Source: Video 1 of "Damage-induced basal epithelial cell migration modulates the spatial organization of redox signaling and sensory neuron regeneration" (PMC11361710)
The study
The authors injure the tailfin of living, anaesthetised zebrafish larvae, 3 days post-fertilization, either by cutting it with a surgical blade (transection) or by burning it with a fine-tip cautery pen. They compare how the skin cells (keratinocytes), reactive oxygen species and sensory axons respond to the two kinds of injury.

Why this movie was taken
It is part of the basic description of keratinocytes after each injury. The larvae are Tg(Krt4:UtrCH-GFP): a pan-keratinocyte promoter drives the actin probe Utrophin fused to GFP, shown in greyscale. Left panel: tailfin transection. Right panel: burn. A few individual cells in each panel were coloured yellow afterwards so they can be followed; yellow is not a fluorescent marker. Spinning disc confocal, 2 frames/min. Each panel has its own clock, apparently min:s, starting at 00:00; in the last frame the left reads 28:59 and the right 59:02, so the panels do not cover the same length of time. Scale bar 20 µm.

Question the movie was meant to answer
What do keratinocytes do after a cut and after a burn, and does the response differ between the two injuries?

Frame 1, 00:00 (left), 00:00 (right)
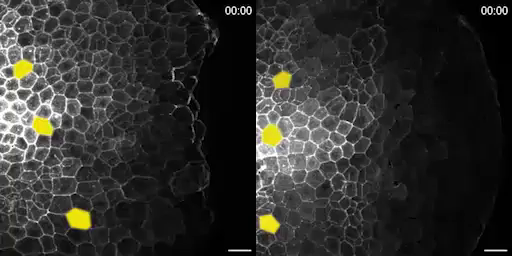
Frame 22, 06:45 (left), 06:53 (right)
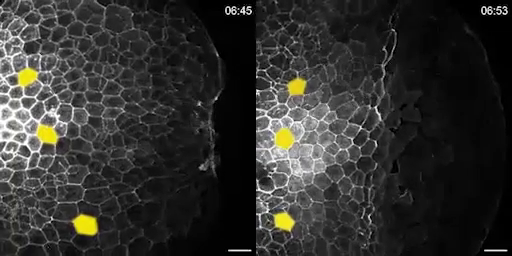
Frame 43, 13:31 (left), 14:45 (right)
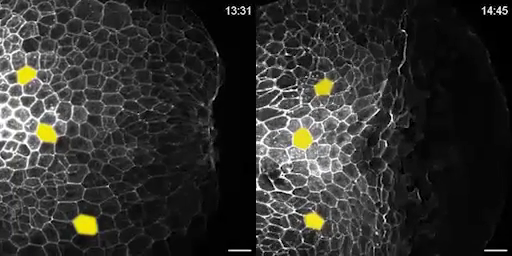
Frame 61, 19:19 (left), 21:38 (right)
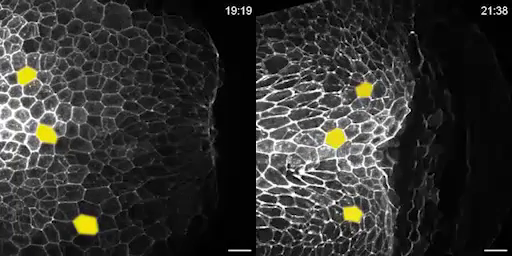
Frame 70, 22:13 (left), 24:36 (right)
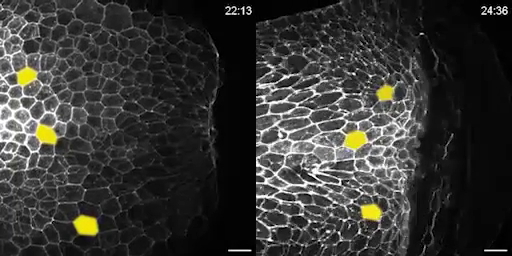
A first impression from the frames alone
Burned sheet slows, then surges after a delay of about 11 minutes. Seen: the tracked cells start at about 2-3 µm/min, fall to about 1 by 06:53, speed up from about 11 min, and hold about 5-6 µm/min from about 20 to 32 min. The cut cells make one short shift and stop. Established: simple elastic recoil or early contraction should be fastest at the start and then decay. Inference: a second process switches on late. It could be recruitment of basal cells, a slowly spreading osmotic or damage signal, or failure of a tether to dead tissue or matrix. The surge begins close to when front cells darken and the cleft opens, so release of a mechanical constraint deserves testing.

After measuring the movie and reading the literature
Burned skin sheet speeds up after slow start
In the one burned fin of this movie, all three marked skin cells first crept and then sped up several-fold, a ramp that the authors already plot as average speed for two sets of ten larvae.

What could not be tested comes first. No inhibitor, mid-course medium change or two-layer imaging can be done on these files, so the cause is inferred, and the order of events across the sheet rests on one larva.

What is seen: in the burned fin, 3 of 3 marked skin cells shift a little, slow to about 1 µm/min by 7 min and then accelerate to about 6-7 µm/min by 24-27 min. Flow over 29 rows agrees and recovers an imposed shift exactly. Each image is repeated three times and four images are skipped; the printed clock corrects for this. The cut fin settles and stays still.

Half of the description needs correction. Two of two debris pieces in the dead tissue make the same first jump. Against that tissue the sheet moves at about 1 µm/min and later speeds up; it does not clearly slow. The early decay is probably whole-fin settling.

Acceleration appears in 3 of 3 other movies of burns in normal medium, but a clear 11-minute delay in only one, and there in one of two cells. Video 3 starts without a pause and Video 2 barely exceeds its starting speed. Three of three isotonic cells never surge. Time zero is the start of imaging, which may explain part of the spread.

Does a tether release start it? Three of three sheet points pass 2 µm/min before three of three front points, and those before two of two debris pieces. The open cleft appears near 15 min, after most of the sheet has begun. That makes the open cleft an unlikely trigger. But front cells already darken near 10-12 min, the middle marked cell is late, and the farthest band is not the earliest, so an earlier failure at the front is not excluded.

The paper holds the main result. Fig 5B plots ten control larvae rising from about 0.015 to 0.07 µm/s by 17-19 min, isotonic flat. Fig 4B shows an initial drop and then a ramp, lowered by the Arp2/3 inhibitor. The text calls the movement immediate; I found no comment on the lag. Active basal crawling that builds up and drags the upper layer is the best account. Membrane dye uptake rises on a similar time course, which is only a correlation.

What remains is the front-last order, opposite to the wound-outward wave after laceration. It needs more larvae. As stated, the finding is in the source paper.

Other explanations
1. Release of a tether starts the surge: about 12%. Against: flow 65-100 µm behind the boundary passes 2 µm/min at 8.9-11.3 min, before the open cleft at about 15 min, and front cells are late. For: front cells already darken at about 10-12 min, and boundary cells take a second step at 17-20 min. Not excluded; cleft onset was judged by eye in one larva. 
2. Stage or whole-larva movement as the surge: under 5%; sheet and dead strip differ by up to 2.9 µm/min at 16 min. As the cause of the fast first minute: about 70%, since 2 of 2 debris pieces share it. 
3. Clock or encoding artefact: under 2%. 
4. Elastic recoil or early contraction alone: about 3%; speed rises and isotonic medium abolishes it. 
5. A distinct late switch rather than gradual build-up: about 10%; Fig 5B is flat for about 5 min (for), Fig 4B ramps from about 2 min (against).

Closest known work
Nearest opened paper: PMC11361710 (source). Same: the ramp, plotted in Figs 4B and 5B. Left as new: only the order of onset by distance, in one larva. 
PMC7721437 Kennard and Theriot 2020 (passages read): laceration, N=8 larvae; cells polarise, migrate and stop within 15-20 min; a wave of cell speed starts at the wound and travels away, about 40 µm/min. Differs: no burn, faster, opposite order. 
PMC11341088 Insight (opened): basal cells drag superficial ones, isotonic block; no kinetics. 
PMC6602581 and PMC11023313: abstract openings only. Gault 2014: seen only as cited, not opened.

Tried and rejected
Tracking the distal fin arc locked onto other edges after about 12 min; debris was used instead. A first run on Videos 2 and 3 returned nothing; replaced by template matching and dot-band tracking. Searches found nothing on delayed acceleration outside the source paper. Open-cleft release as the trigger was tested by onset against distance and came out unlikely, but earlier front-cell failure was not tested. Order by distance was not measured in Videos 2-4.

